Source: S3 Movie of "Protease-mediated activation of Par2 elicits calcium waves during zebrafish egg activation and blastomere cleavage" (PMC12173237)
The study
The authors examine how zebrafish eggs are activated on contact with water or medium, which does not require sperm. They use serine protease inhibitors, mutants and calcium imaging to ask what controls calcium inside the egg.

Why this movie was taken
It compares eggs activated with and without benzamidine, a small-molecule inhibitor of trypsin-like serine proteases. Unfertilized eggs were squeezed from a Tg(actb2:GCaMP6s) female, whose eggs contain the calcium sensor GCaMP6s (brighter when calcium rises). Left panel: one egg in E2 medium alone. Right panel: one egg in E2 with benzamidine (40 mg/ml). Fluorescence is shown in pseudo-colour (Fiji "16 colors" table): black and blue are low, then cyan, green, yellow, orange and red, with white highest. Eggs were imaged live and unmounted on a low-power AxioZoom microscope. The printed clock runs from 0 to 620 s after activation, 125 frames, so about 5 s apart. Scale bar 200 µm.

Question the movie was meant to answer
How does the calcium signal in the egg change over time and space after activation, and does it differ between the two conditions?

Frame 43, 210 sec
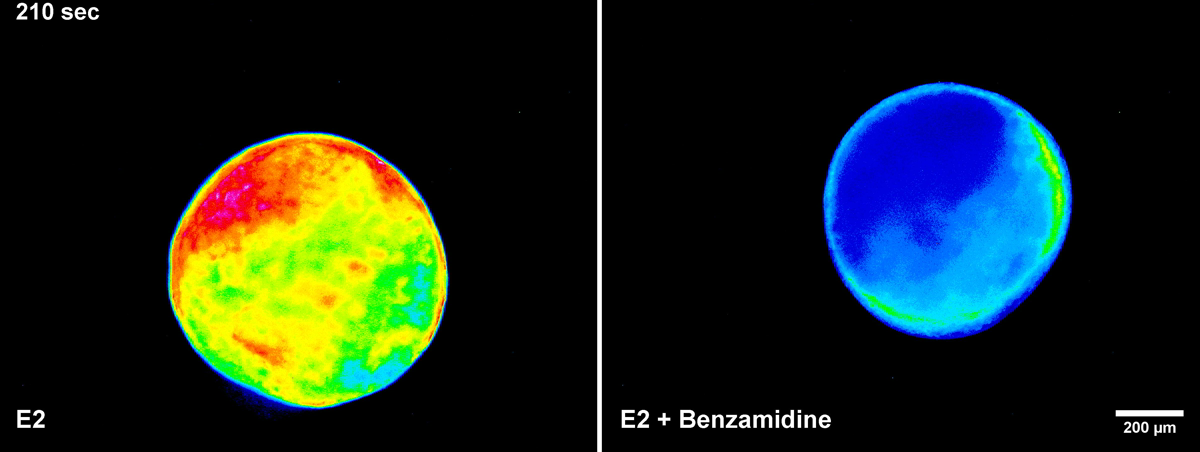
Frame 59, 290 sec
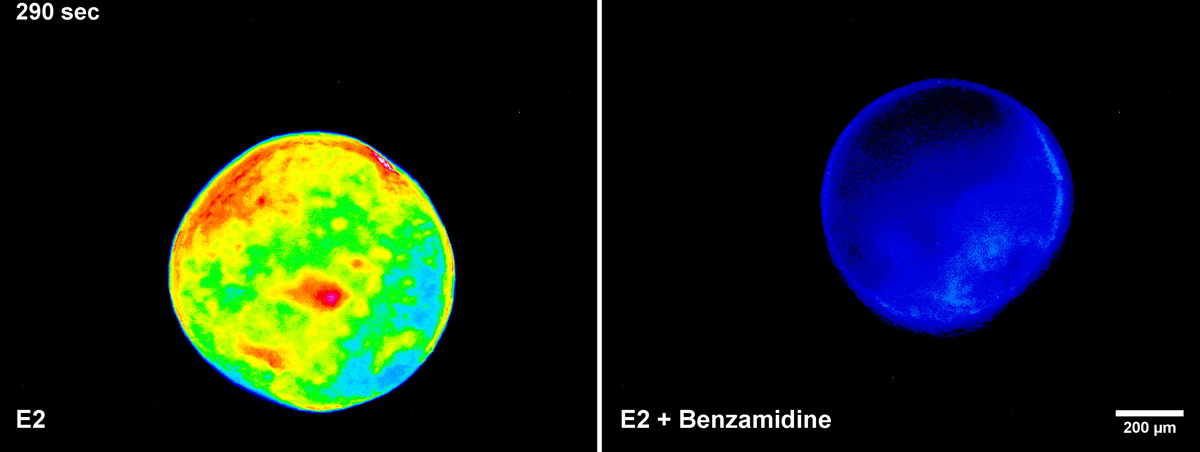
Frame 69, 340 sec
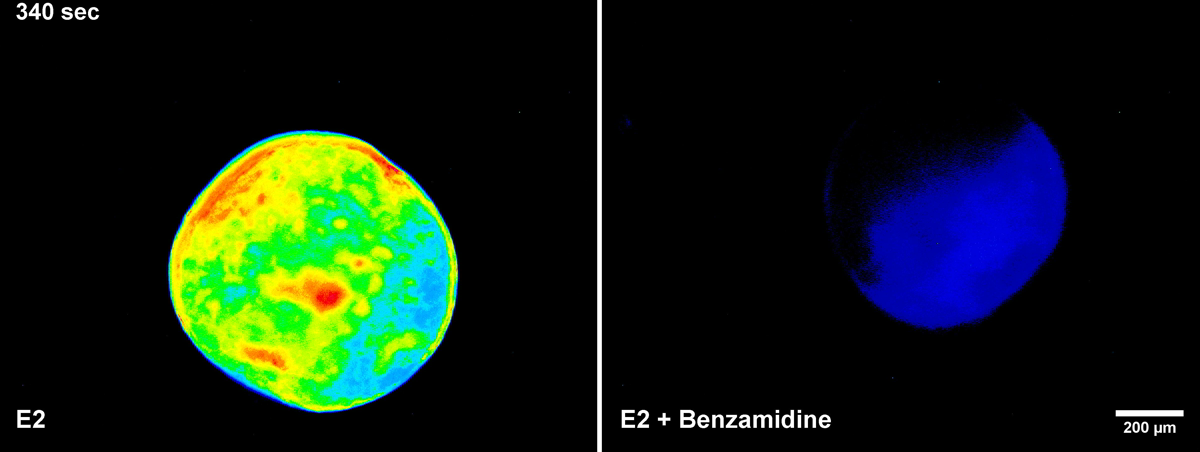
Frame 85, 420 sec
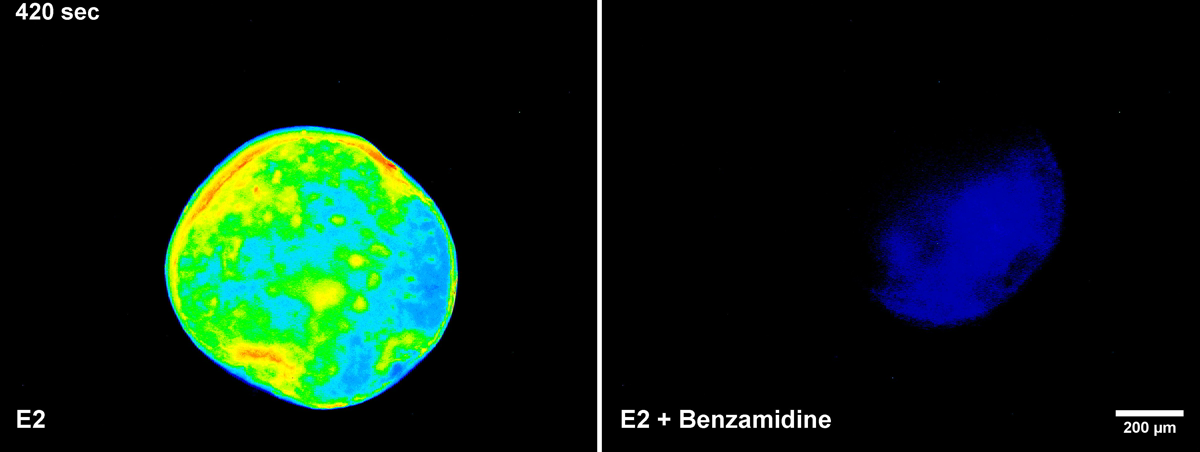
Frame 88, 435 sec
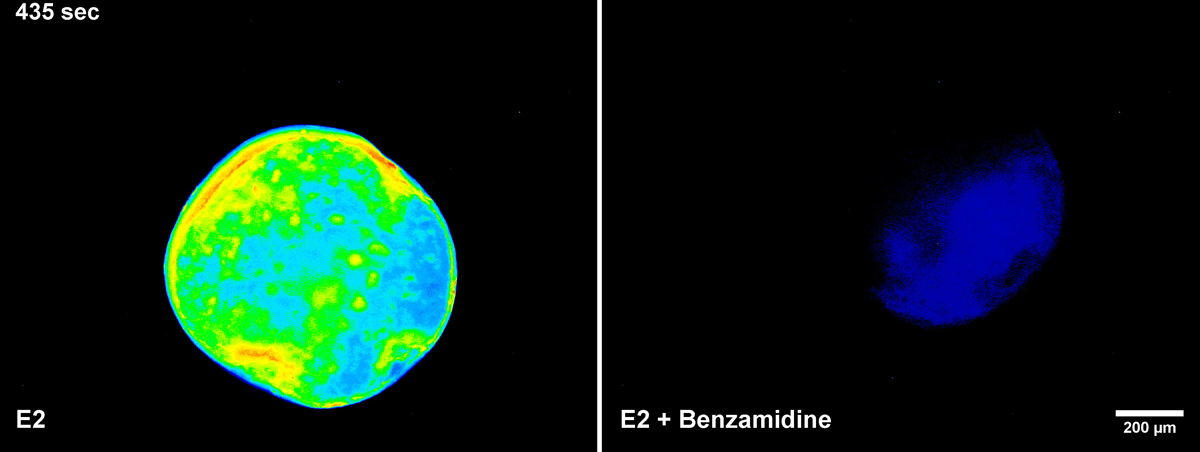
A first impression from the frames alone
A late, stationary calcium focus rises while the rest of the egg recovers, and gains a one-sided tail. Seen: a focus appears from about 170 s, brightens against a falling background until about 265 s, holds, dims from about 315 s, and merges by about 460 s. From about 265 to 370 s a moderately high smear extends to one side of it, so it is not simply round. Inference: this could be a second local calcium release, a cytoplasmic channel between yolk masses filling with sensor, or the animal pole seen nearly face-on, with a signal linked to completion of meiosis. Its gain while neighbours dim argues against bleaching or uniform recovery. The benzamidine egg has no counterpart.

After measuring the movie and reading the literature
Late bright spot inside an activated zebrafish egg
In one activated zebrafish egg, and more weakly and later in a second, a patch near the middle of the visible face brightened for a few minutes while the egg's overall calcium signal was falling; a delayed local calcium rise is the likeliest cause but was not tested directly.

What was not tested comes first: these are single-colour, widefield films of unmounted eggs, with no inert reference colour, depth information or pole marker, so calcium cannot be separated with certainty from local amount of sensor or from optics.

What is seen: in the S3 control egg, one patch near the middle of the visible face brightens from colour step 8.1 at 170 s to 12.5 at 270-290 s while the ring around it falls from 7.3 to 6.7 and the egg mean from 8.6 to 7.2. It holds until about 310 s and is back at ring level by 470 s. It stays put within a few pixels. It is elongated from its first appearance, so the tail is not a later addition, and a smaller nearby spot also rises, peaking earlier.

How often: among six control eggs in the films opened, a late central rise is found in two, strongly in this one and weakly, about 200 s later, in the S2 egg, where part of the rise may be moving texture. Two of the six are not fair tests (saturation, a shift). The two S1 eggs are testable and do not repeat it, though those films end early. S1 Fig C shows a large central patch in an E2 egg at 250 s, but a still cannot show a rise and may even be the same egg. The inhibitor eggs lack a focus, but sit near the floor of the display.

What it may be: the patch is angular and lies between rounder, dimmer bodies, as a pocket of cytoplasm in the yolk would (inference). A delayed local calcium rise is the best reading, about 0.5: on average nearby texture does not converge, and the excess disappears. Against this, the texture match is poor at onset, some points do move inward, and the area near the focus spreads less than the rest, so gathering of sensor-rich cytoplasm (0.25) or an optical effect of egg rounding (0.2) remain open. A meiosis or animal-pole signal is unlikely.

What is new: the source paper displays such a patch but plots only whole-egg means and does not comment on it in the passages read. The nearest paper opened is the source itself; what is added is the time course of a late, local rise in one egg. Leung, Webb and Miller 1998, on calcium transients during ooplasmic segregation, is known to me here only as a cited title and could already cover it. The deciding test is optical sectioning with an inert red protein in oriented eggs, with IP3 receptors blocked after the first wave.

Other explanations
(a) More sensor/cytoplasm gathering in a pocket or channel, about 0.25. For: ooplasmic segregation begins at this stage; pocket shape; the relative-spreading result above. Against: the excess is gone by 470 s, which would require the pocket to drain (possible if cytoplasm streams on); test blind to flow in depth. 
(b) Optical effect of egg swelling, rounding or turning (deep bright region coming into view, yolk bodies moving aside), about 0.2. For: visible area grows 57,472 to 61,671 px over frames 35-59, eggs unmounted, widefield. Against: texture matches well from frame 41 on (correlations 0.55-0.97, mostly above 0.75), and neighbours dim. 
(c) Animal pole or meiosis signal seen face-on, about 0.04. Against: a bright lasting cap, perhaps the future blastodisc, lies at the upper left edge (inference, no pole marker), and the focus is far broader than a spindle. 
(d) Colour-table, compression, bleaching or repeated-frame artefact, about 0.01; a gradual rise of over 4 steps excludes it.

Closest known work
Nearest opened: PMC12173237 (source; checks and figures): same sensor and experiment, S1 Fig C displays a central patch; what is left is the time course, i.e. that in S3 the patch rises late, from 180 s, against a falling egg. 
PMC12176225 (primer, opened): wave reaches the antipode within 1 minute; no late focus in the passages read; cites Lee, Webb and Miller 1999 on the wave traversing the egg. 
PMC11302925 (opened): streamers carry cytoplasm to the animal pole, mutants keep cytoplasmic patches in yolk; cites Leung, Webb and Miller 1998, 'Calcium transients accompany ooplasmic segregation in zebrafish embryos', by title the closest kind. 
PMC6274931 (review, opened): general egg activation only in the passages read. 
Not opened: Leung 1998, Lee 1999, Sharma and Kinsey 2008, Fuentes and Fernandez 2010, PMC2723070. Leung 1998 could already describe this; novelty is untested against it.

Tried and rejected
First LUT inversion returned nothing; redone in a check. Texture tracking for inflow: no mean inflow, but weak at onset and mixed at single points. Late-rise map: flagged edges or moving boundaries in S6 WT (2.31 at r/R 0.80), S7 WT (14.35 at r/R 0.89), S10 IP3 (1.88 at r/R 0.73), not counted as foci; the S1 fertilized map shows contour banding, since S1 uses a smoother colour scale for which the inversion is coarser. In S2, the other two hand-picked points rose only about 0.7 or less, and many small texture spots also exceed 1 step (7,501 px), so S2 is partly moving texture. Inhibitor eggs, mild mutant and severe mutant lack a late rise above 1 step, but the benzamidine, aprotinin, severe and KCl eggs sit near the scale floor, so this says nothing about protease dependence.

